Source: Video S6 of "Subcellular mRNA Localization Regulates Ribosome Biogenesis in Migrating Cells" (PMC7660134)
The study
The authors ask where mRNAs encoding ribosomal proteins sit in migrating human cells, and what controls this. Cells sit on top of a filter with 3 µm pores and push protrusions through to the underside.

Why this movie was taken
It tests the 5′TOP motif, a pyrimidine stretch at the 5′ end of these mRNAs. Living MDA-MB231 breast cancer cells carry a doxycycline-inducible reporter mRNA with MS2 repeats and, in S6, a mutated 5′TOP motif. They received doxycycline (2 μg/mL, 12 h) and formed protrusions for 2 h before imaging. The grey signal is GFP-MCP, which binds MS2 repeats; tagged mRNA particles would appear as small bright spots, unbound protein as an even glow. Single panel, filmed from below the filter at 100×, one frame per 200 ms for 3 s. Dashed lines probably outline protrusions. No clock or scale bar is visible.

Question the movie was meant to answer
How is the GFP-MCP signal distributed within the protrusions, and does it change over these seconds?

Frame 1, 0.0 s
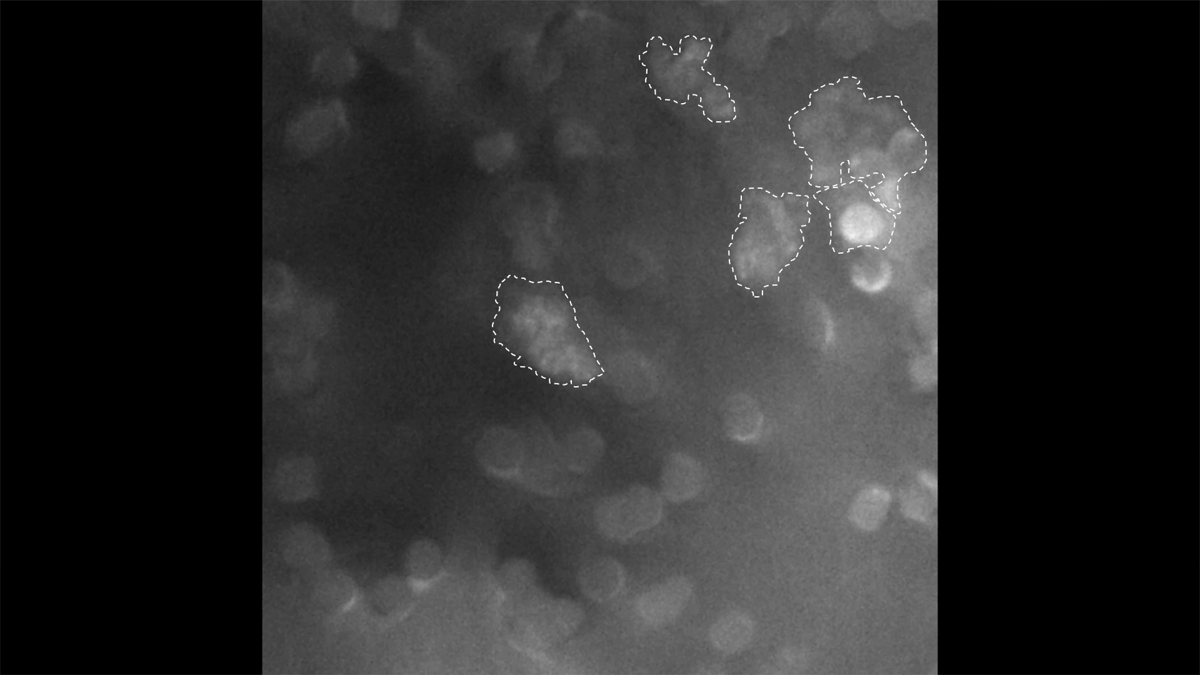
MDA-MB231 cells sitting on top of the filter have pushed actin-driven protrusions through its 3 µm pores, and we are looking up at the ends that emerged underneath. The pores are too narrow for nuclei to pass easily, so the protrusions are mainly cytoplasm, supplied with mRNA by transport, diffusion or local anchoring. In other work, the 5′TOP motif couples translation of ribosomal protein mRNAs to growth signalling, partly through the RNA-binding protein LARP1 (PMC5419741). Whether this reporter carries the intact or the mutated motif is not certain: the study's movies run as two pairs of cells without and with visible grains, then two of protrusions, and this appears to be the first of those, which points to the intact motif.

At this moment the protrusions hold GFP-MCP as an uneven haze, but the central one is finely grainy, while the large one near the brightest pore is smoother. In the study's movies of whole cells, unbound GFP-MCP sits mostly in the nucleus. The cytoplasm is smooth in two of those movies, probably before reporter induction, and crowded with grains in two others, probably after doxycycline. The graininess here could therefore be densely packed reporter mRNA, although uneven thickness or organelles that exclude GFP-MCP could also mottle it. The brightest disc, inside one outline, matches the many pore-sized discs elsewhere and is far too large for a single mRNA particle; it is probably a cytoplasm-filled pore carrying light from the cell above. A single frame cannot show whether any mRNA is moving or anchored.

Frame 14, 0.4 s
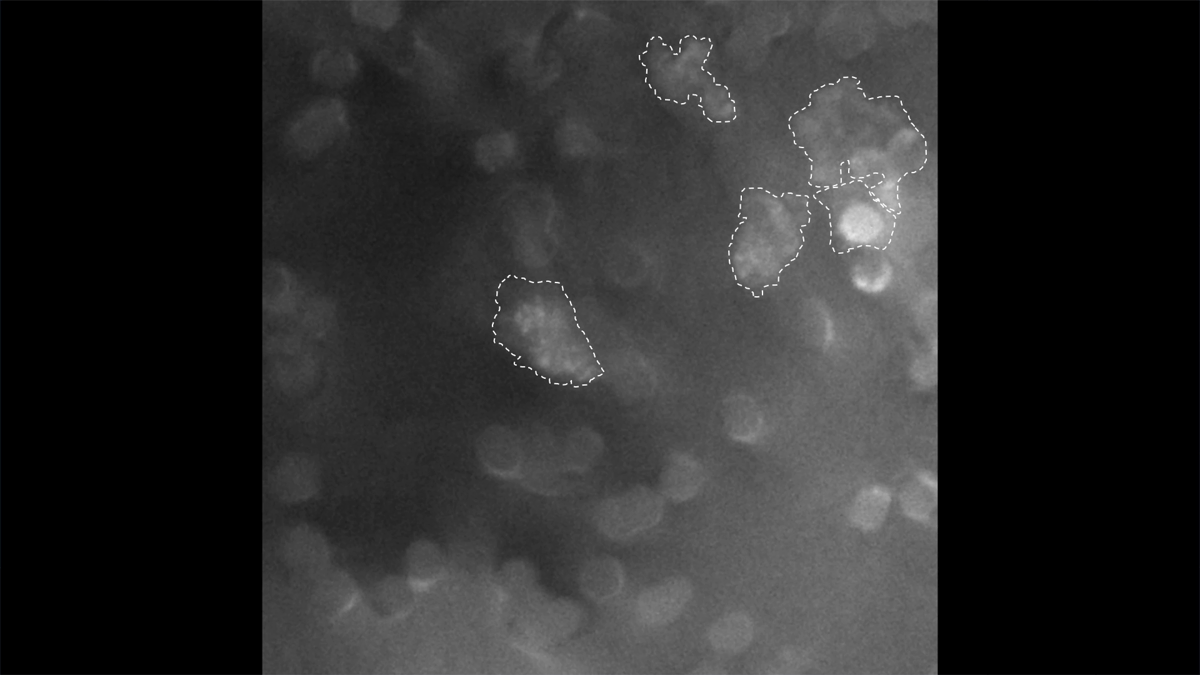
The central protrusion rearranges its fine grains while keeping its shape: in the first new image, taken about 0.2 s after the last, compact clumps have formed at its upper end and others have gone. The grains that change are about 0.4 µm wide if the pore discs are 3 µm, close to the blur of a single small object. The change far exceeds image noise, whereas pore discs of similar brightness do not change at all and their rims stay equally sharp. A focus shift therefore cannot explain it; something inside this cytoplasm is moving.

Reporter mRNA carrying GFP-MCP is the likeliest source. In other cells, mRNAs diffuse at about 0.1 to 0.4 µm²/s (PMC4764586), or a few tenths of a micrometre in this time, enough to reshuffle a crowded field of particles. Free GFP-MCP should spread over micrometres and blur into haze. The broad bright and dim regions persist, which probably reflects cytoplasmic thickness, organelles, or mRNA that is held in place. The grains are too crowded to follow singly, so neither anchoring nor directed transport is shown. Extension, which usually takes seconds to minutes, is not seen.

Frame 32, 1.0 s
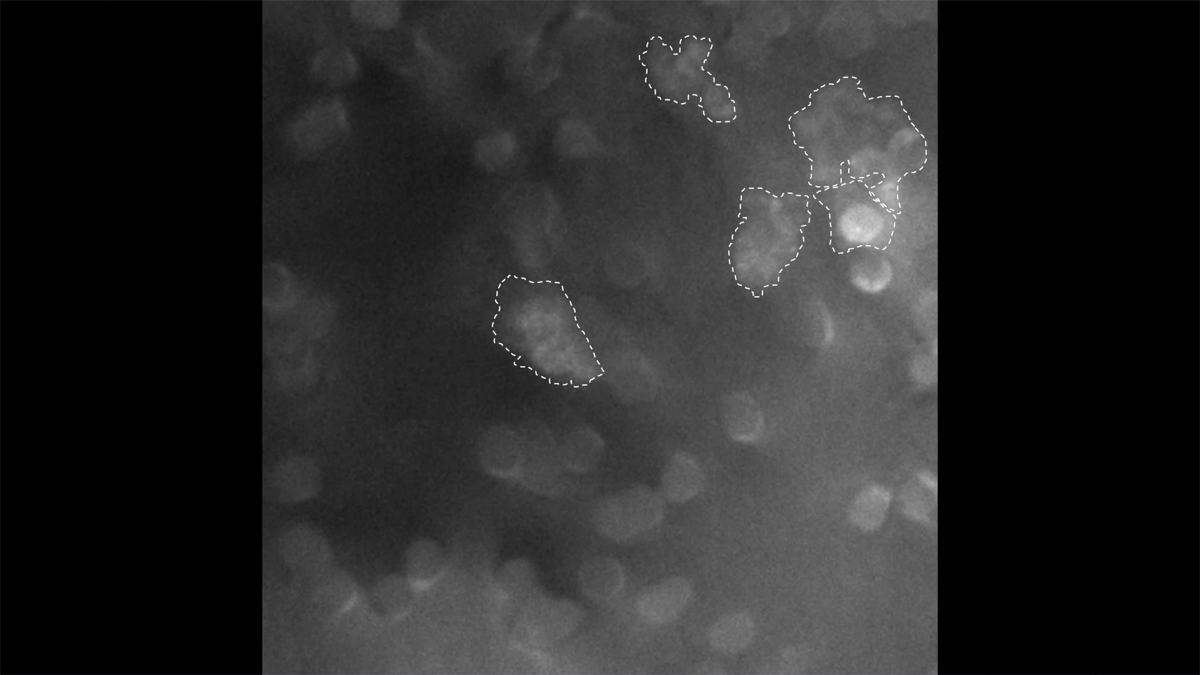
The central protrusion keeps reshuffling its grains over these 0.6 s: the clumps at its upper end break up, others appear along its length and toward its tail, and each new image shows a different fine arrangement. The overall graininess goes slightly up and down from image to image rather than falling steadily, as expected when crowded particles happen to overlap or separate. The protrusion to its right changes in the same way but more weakly. Neither extends nor retracts.

Pore rims keep their sharpness and the pore discs keep their texture, so focus is not driving the change, and the loss of particular clumps need not mean that mRNA particles have dissolved. This supports mobile reporter mRNA in these two protrusions, although small moving vesicles that exclude GFP-MCP could add to it. No spot can be followed from one image to the next, because neighbours are about as close together as the distance an mRNA would move. All structures dim together by several percent, which fits photobleaching.

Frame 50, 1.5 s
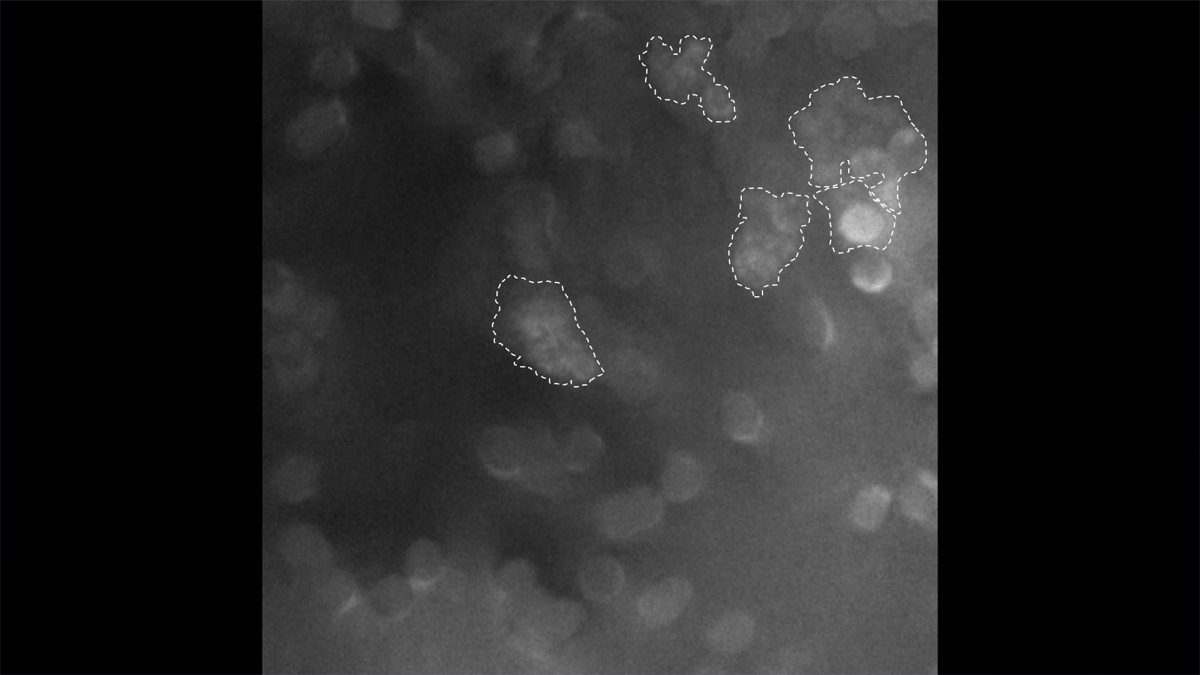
The protrusions hold their outlines over this half second, with no visible extension or retraction, while the grains of GFP-MCP in the central one keep shifting. Its brighter upper body and mottled tail persist, but the fine pattern within them differs clearly between successive images, and pore discs of similar brightness show no such change. The signal dims by about 5% over this interval in the field as a whole, and by about 13% since the start, which fits photobleaching better than mRNA leaving the protrusions.

The pores serve as a rough ruler: if the discs are 3 µm wide, the central protrusion is only about 6 to 10 µm across. Free protein of this size typically spreads several micrometres in half a second, so the persistent broad pattern favours differences in thickness or excluding organelles, or some GFP-MCP held on fixed structures. In other cells, unanchored mRNAs move roughly half a micrometre in this time, whereas anchored ones stay put. Part of the fine pattern is quickly lost and part persists, so mobile reporter mRNA is likely and an anchored fraction possible, but no single particle can be followed to prove either.

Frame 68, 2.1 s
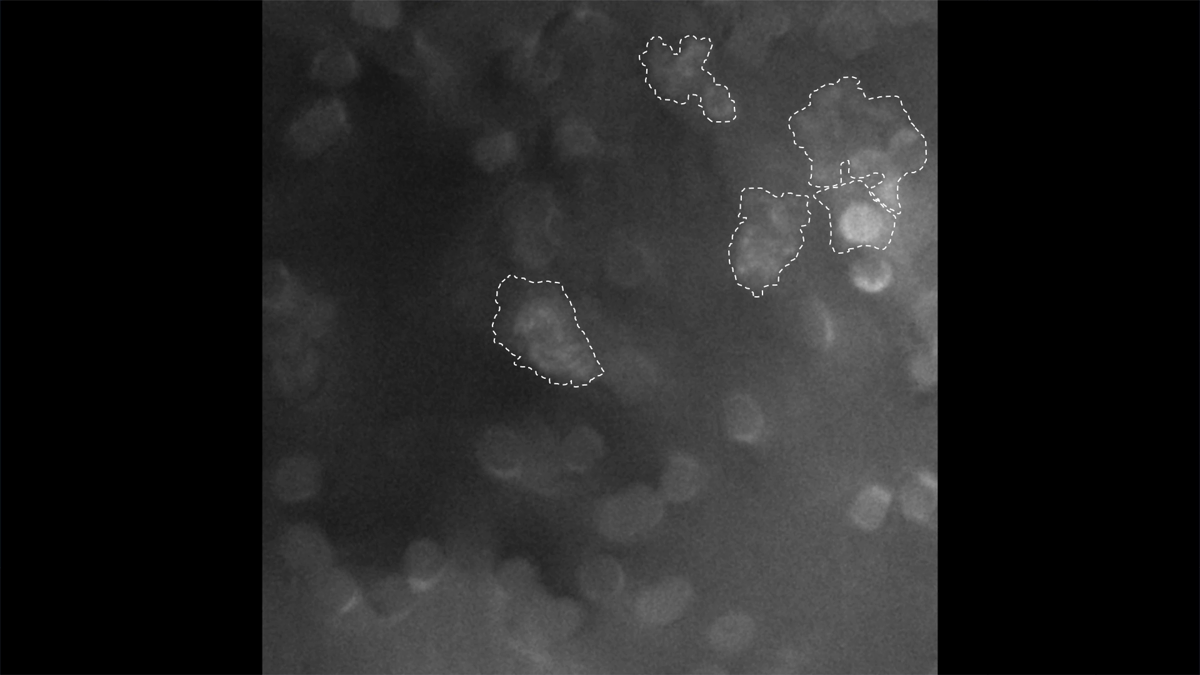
The central protrusion continues to rearrange its grains while neither it nor its neighbours extend or retract. The fine pattern is different again from that at 1.5 s, with short bright strands and clumps around dimmer patches, but it is no more or less grainy overall. The protrusion to its right also keeps changing, more weakly and with its own timing. The pore rims show no common gain or loss of sharpness, so the tissue has not moved through focus.

The strands look like neighbouring particles blurred together, and they do not last. In crowded cytoplasm, reporter mRNAs diffusing by a few tenths of a micrometre between images would produce this constant reshuffling. Vesicles and mitochondria that exclude GFP-MCP probably account for some dim patches, but slow organelles alone would leave a steadier pattern. The dimming continues in protrusions, pore discs and haze, fitting bleaching, with no sign that reporter mRNA is entering or leaving.

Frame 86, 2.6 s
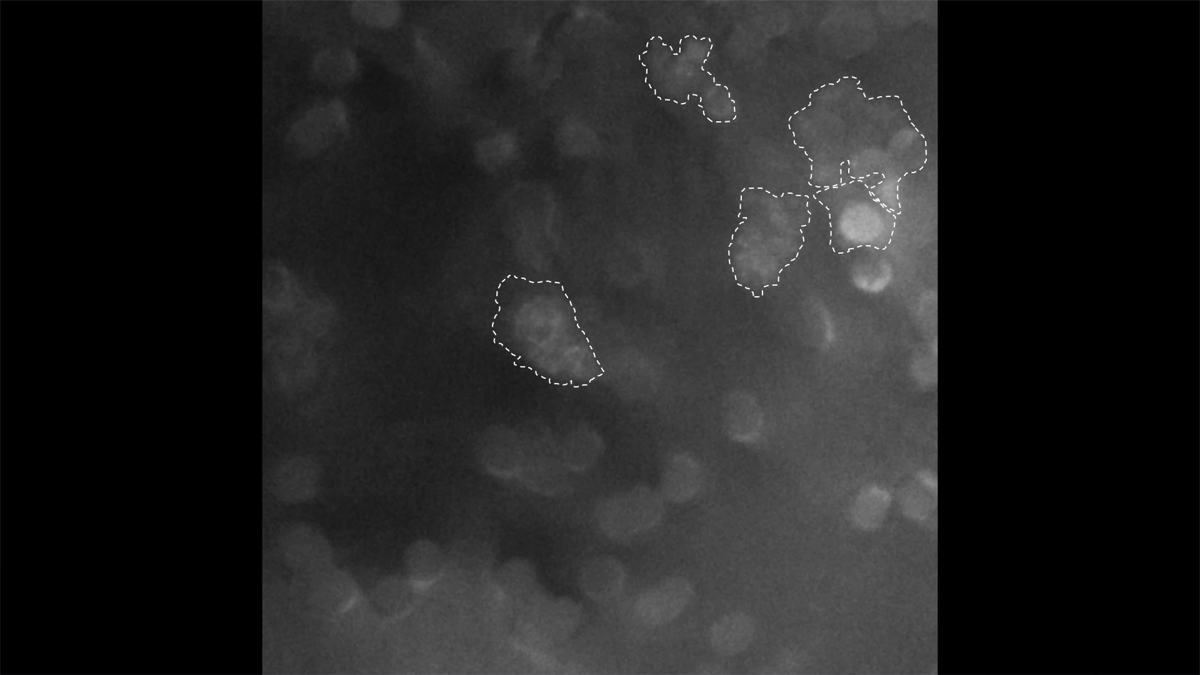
The protrusions still neither extend nor retract, and GFP-MCP keeps its broad distribution. In the central protrusion the changing grains briefly form brighter curved strands around rounded dim patches in the upper body, with a few clumps in the tail. Excluding organelles could shape such patches, but they are not identified by any marker, and similar arcs can arise when moving particles overlap by chance.

The pattern rearranges within about 0.2 s, between one image and the next. The protrusion to its right changes less, and pore discs remain steady throughout, so the motion belongs to the protrusions rather than to focus. This continues to favour mobile reporter mRNA in a crowded cytoplasm. Small bright patches in the central tail stand out briefly, but none keeps its identity long enough to be called a single reporter particle. Directed transport, anchoring and net enrichment therefore remain unshown.

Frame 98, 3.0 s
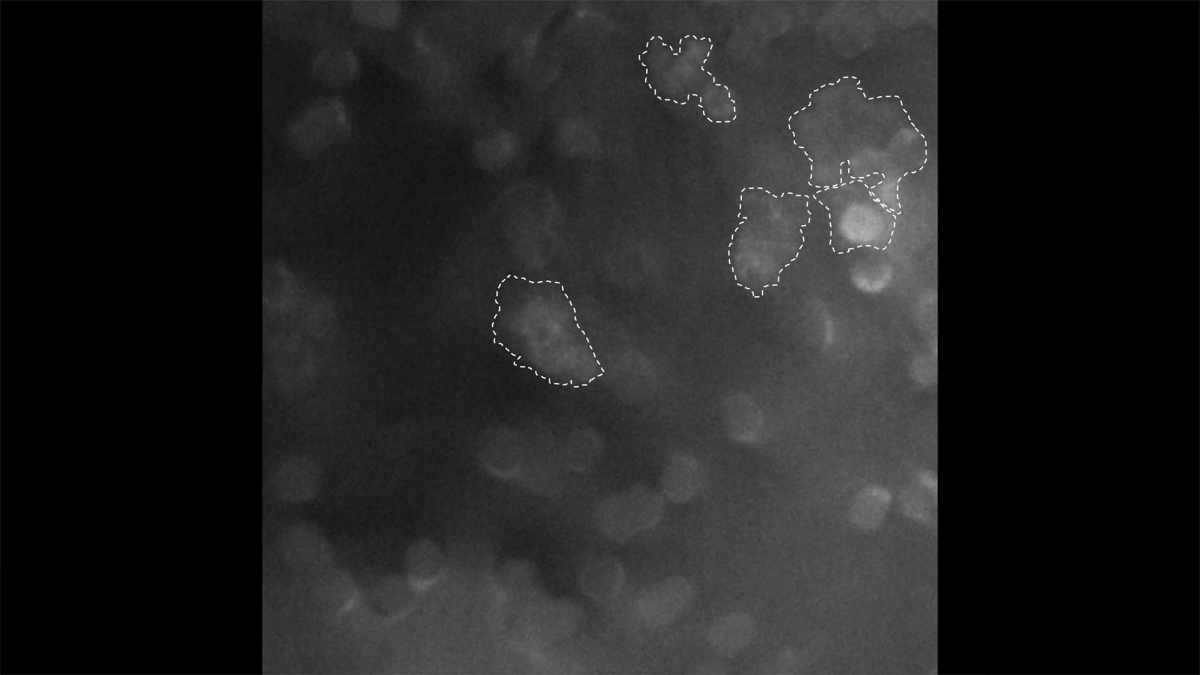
The protrusions end the 3 s without visible extension, retraction or net redistribution of GFP-MCP. In the central protrusion, the curved strands and tail clumps give way to another arrangement, with a bright patch near its middle and a softer tail. The protrusion to its right changes only modestly and keeps its brighter lower end. The rounded dim patches do not persist in the same form, so they are poor evidence for particular organelles.

Across the movie, the changing grains are confined to outlined protrusions, strongest in the central one and weaker to its right, while the pore discs show little beyond noise. The study's other protrusion movie, filmed the same way, shows smooth protrusions with almost no such change, and its whole cells with grainy cytoplasm shimmer in the same manner. Organelle jostling alone would be expected in both protrusion movies, so mobile reporter mRNA is the better explanation here. The field has dimmed by about a quarter and the central protrusion by about 30%; bleaching explains most of this, though slow exchange of bound GFP-MCP or some particle loss could add to it. If this is the intact motif, the pair fits reporter mRNA reaching protrusions with help from the motif, but one field each and 3 s cannot show delivery or net enrichment.

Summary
MDA-MB231 cells push cytoplasm through 3 µm pores, and mRNA can enter these protrusions by diffusion or transport, or stay there by anchoring. In other work, the 5′TOP motif links translation of ribosomal protein mRNAs to growth signalling, partly through LARP1 (PMC5419741). GFP-MCP reports both tagged mRNA and unbound protein. Whether this reporter's motif is intact or mutated is not certain; the order of the study's movies favours the intact motif.

From 0.0 to 3.0 s the protrusions held an uneven haze of GFP-MCP, with grains about 0.4 µm wide in the central one. These rearranged between successive images, 0.2 s apart, throughout the movie, and more weakly in the protrusion to its right. Pore discs of similar brightness stayed steady and their rims kept their sharpness, so neither noise nor focus explains it. The pace fits mRNA diffusing at the 0.1 to 0.4 µm²/s measured elsewhere (PMC4764586). The broad signal stayed in place, with no visible extension, retraction or net redistribution; the fixed outlines themselves are not evidence of this. The field dimmed by about a quarter and the central protrusion by about 30%, mostly as bleaching would predict.

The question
The movie answers this partly. GFP-MCP is spread through the protrusions as haze plus, in the central one and to a lesser degree its neighbour, crowded grains that are probably reporter mRNA. The broad distribution persists while overall brightness falls (compare 0.0 and 3.0 s). The fine pattern changes continually (0.0, 0.4, 1.5 and 2.6 s); part is lost within a few tenths of a second and part persists, but no single spot can be followed.

The study's other protrusion movie shows smooth protrusions with almost no such change. If this one is the intact motif and that one the mutant, the pair fits the motif helping mRNA reach protrusions. Expression level, focus and choice of field could also differ, so more cells and a count of particles in the cell bodies are needed.

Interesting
1. The central protrusion's grains reshuffle within about 0.2 s (0.0 to 0.4 s and 2.6 to 3.0 s), while its broad pattern persists. Mobile reporter mRNAs would do this; moving vesicles could contribute. Confidence is high that the change is real and moderate that it is mRNA. Image sparser reporters faster, release ribosomes with puromycin, and co-label organelles.

2. Neighbouring protrusions differ: the central one shimmers strongly, the one to its right less, and the large one near the brightest pore hardly at all (1.0 and 2.6 s). Their cells may express different amounts of reporter, or the protrusions may differ in depth or maturity. Confidence that they differ is high; the cause is unknown. Count reporter mRNA by single-molecule FISH in protrusions and cell bodies, with a volume dye.

3. Several pore discs have a brighter crescent on one side throughout. Cytoplasm may be pressed against one pore wall, or the filter may bend the light. The crescents are clear, but a cellular cause is uncertain. Image a membrane marker in 3D alongside dye-filled, cell-free pores.

